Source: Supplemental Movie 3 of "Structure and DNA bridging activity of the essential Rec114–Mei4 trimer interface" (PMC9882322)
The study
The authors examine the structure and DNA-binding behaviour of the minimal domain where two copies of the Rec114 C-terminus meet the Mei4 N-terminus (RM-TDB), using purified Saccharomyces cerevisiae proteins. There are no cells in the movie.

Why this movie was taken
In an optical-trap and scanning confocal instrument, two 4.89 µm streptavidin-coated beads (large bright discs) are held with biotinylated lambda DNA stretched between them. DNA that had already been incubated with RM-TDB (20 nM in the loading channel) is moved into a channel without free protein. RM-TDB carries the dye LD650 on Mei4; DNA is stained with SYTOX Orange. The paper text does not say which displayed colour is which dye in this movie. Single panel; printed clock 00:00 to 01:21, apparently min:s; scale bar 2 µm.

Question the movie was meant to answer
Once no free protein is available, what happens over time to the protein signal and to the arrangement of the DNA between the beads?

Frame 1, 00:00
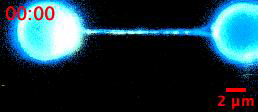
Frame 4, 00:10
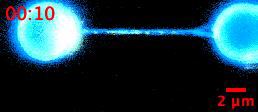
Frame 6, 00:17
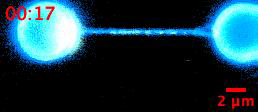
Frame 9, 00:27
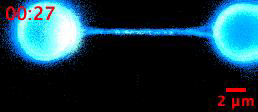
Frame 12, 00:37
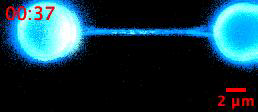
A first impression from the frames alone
RM-TDB leaves the DNA from both ends inward, left end first, and a mid-span core survives longest. Frames show RM-TDB emptying next to the left-hand bead first, then stepping inward from the right around 00:30. This leaves a core that shrinks from about 6 µm at 00:27 to under 2 µm at 00:51. Simple independent unbinding would dim all positions alike, and so would even bleaching. Inference: bridges near the anchors carry the load and fail first, or neighbours in the central clusters retain each other (cooperative binding or local recapture). Lambda DNA also has a GC-rich and an AT-rich half, so sequence preference is a third option. If force sets the order, Rec114–Mei4 bridges would be load-sensitive and lost as a front rather than at random.

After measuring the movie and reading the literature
Protein bridge shortens as its DNA forks open
On the one DNA bridge filmed, protein is lost from both ends before the middle once free protein is removed, as the paper's own figure marks, and most of the visible shrinking is what ordinary fading of an unevenly loaded track would give.

When lambda DNA molecules joined by the Rec114-Mei4 domain leave free protein, the protein disappears over about a minute. The reader saw it empty from both ends inward and proposed load-sensitive bridges or neighbour retention. What follows is one bridge. No second release movie, single-duplex control, force series or shuttered laser is available, so cause is untested.

The shrinkage is in the pixels: detectable protein spans 5.9 µm at 27 s, 2.5 µm at 31 s and 0.6 µm at 51 s. 'Left first' is not right; the dim far-right bin halves by 7 s, before the left.

A shrinking visible core is what ordinary fading gives when the track starts brightest left of centre. With one rate everywhere and each position's own starting level, the right end is never farther in than expected (0 of 13 frames, all six settings), so the right-hand step needs no front. The left end is farther in than the 95% limit in 2-7 of 13 frames; five of six settings rarely reproduce that, one does in 11% of simulations. The left flank also decays faster (about 0.05 per s) than the centre (0.035).

Against an ends-inward law, time to half signal depends on distance from the middle only when the outermost bins are included (13 bins rho -0.57; 11 interior bins rho -0.28, not significant). Two features hint at clusters: a segment decaying at 0.019, and a right flank that holds for 24 s and then drops. But four windows at x 112-156 favour a plain exponential, and I chose the comparison after looking.

Both DNA forks move inward, 0.6-1.2 µm on the left and 0.6-0.8 µm on the right, several times less than the visible protein ends. Most signal is thus lost from DNA that still looks joined, which argues against a fork-driven front as the main cause. Duplexes closer than the optical limit, or bridged by bleached or sparse protein, would look the same.

The source paper already makes the main point: loss at 0.034 ± 0.014 per s, coincident with tethers coming apart, with arrows moving inward from both ends on this tether in Fig. 5e, and a tangential-force proposal. It fits whole regions. In Fig. s9b signal beside one bead lasts, against a general ends-first order. None of the four other movies shows release. End-wise loss from cooperative clusters is known for gp32.

Commitment: on this bridge, track-wide fading of an uneven track plus extra loss at opening fork ends, 0.6. Decay by position over the authors' seven raw bridges, with a shuttered laser, would decide.

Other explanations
(1) Detection threshold with one rate everywhere: explains the core and the right end; against it, the left end, left versus centre rates and the slow x 142-154 segment; 0.15. (2) Force-driven front from both anchors: for it, both forks open and force reverses binding in Fig. 5f/s9c; against it, the right flank is no faster than the centre, interior rates show no trend with distance, and the visible protein ends retreat 3-4 µm while the forks move about 1 µm; force not varied here; 0.1 as main cause. (3) Neighbour retention or recapture in clusters: for it, the slow segment and flat-then-drop right flank; against it, four windows at x 112-156 clearly favour a plain exponential, and the windows were examined after the kymograph; 0.1 as main cause. (4) Bleaching: about 0.01 per s for foci in the paper, so probably minor; uneven illumination was not measured; 0.05. (5) Lambda sequence: orientation unknown, not testable.

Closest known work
Nearest: PMC9882322 (opened; source) and its published version PMC10393192 (opened by keyword): same tether, inward arrows, loss coincident with separation, force mechanism. Left as new: only the uneven decay rates along one bridge. PMC10484735 (opened by keyword): gp32 leaves ssDNA from ends of cooperative clusters, or along the whole length when overcrowded; no bridging of duplexes. PMC5681504 (opened by keyword): H-NS bridges need lower force in unzipping than in shearing geometry; no imaging by position. PMC3322154 (opened by keyword): braided stained DNA pair in tweezers; related geometry, different question.

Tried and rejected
F test of one rate for interior bins (F about 7): treats noise as independent and leans on x 142-154. Fixed-threshold DNA width: replaced by second moments because SYTOX brightens. Inward drift of single clusters: suspected in the kymograph, too faint to track. Saturation of the tract: rejected. Bead movement: right bead steady to about 3 px, apparent left edge recedes about 4-6 px as its glow dims, too little. Starting level as the cause of faster relative loss: rejected (rho 0.07). The left-end excess weakens at one null setting (rate 0.044, broad noise: 2 of 13 frames, 11% of simulations).

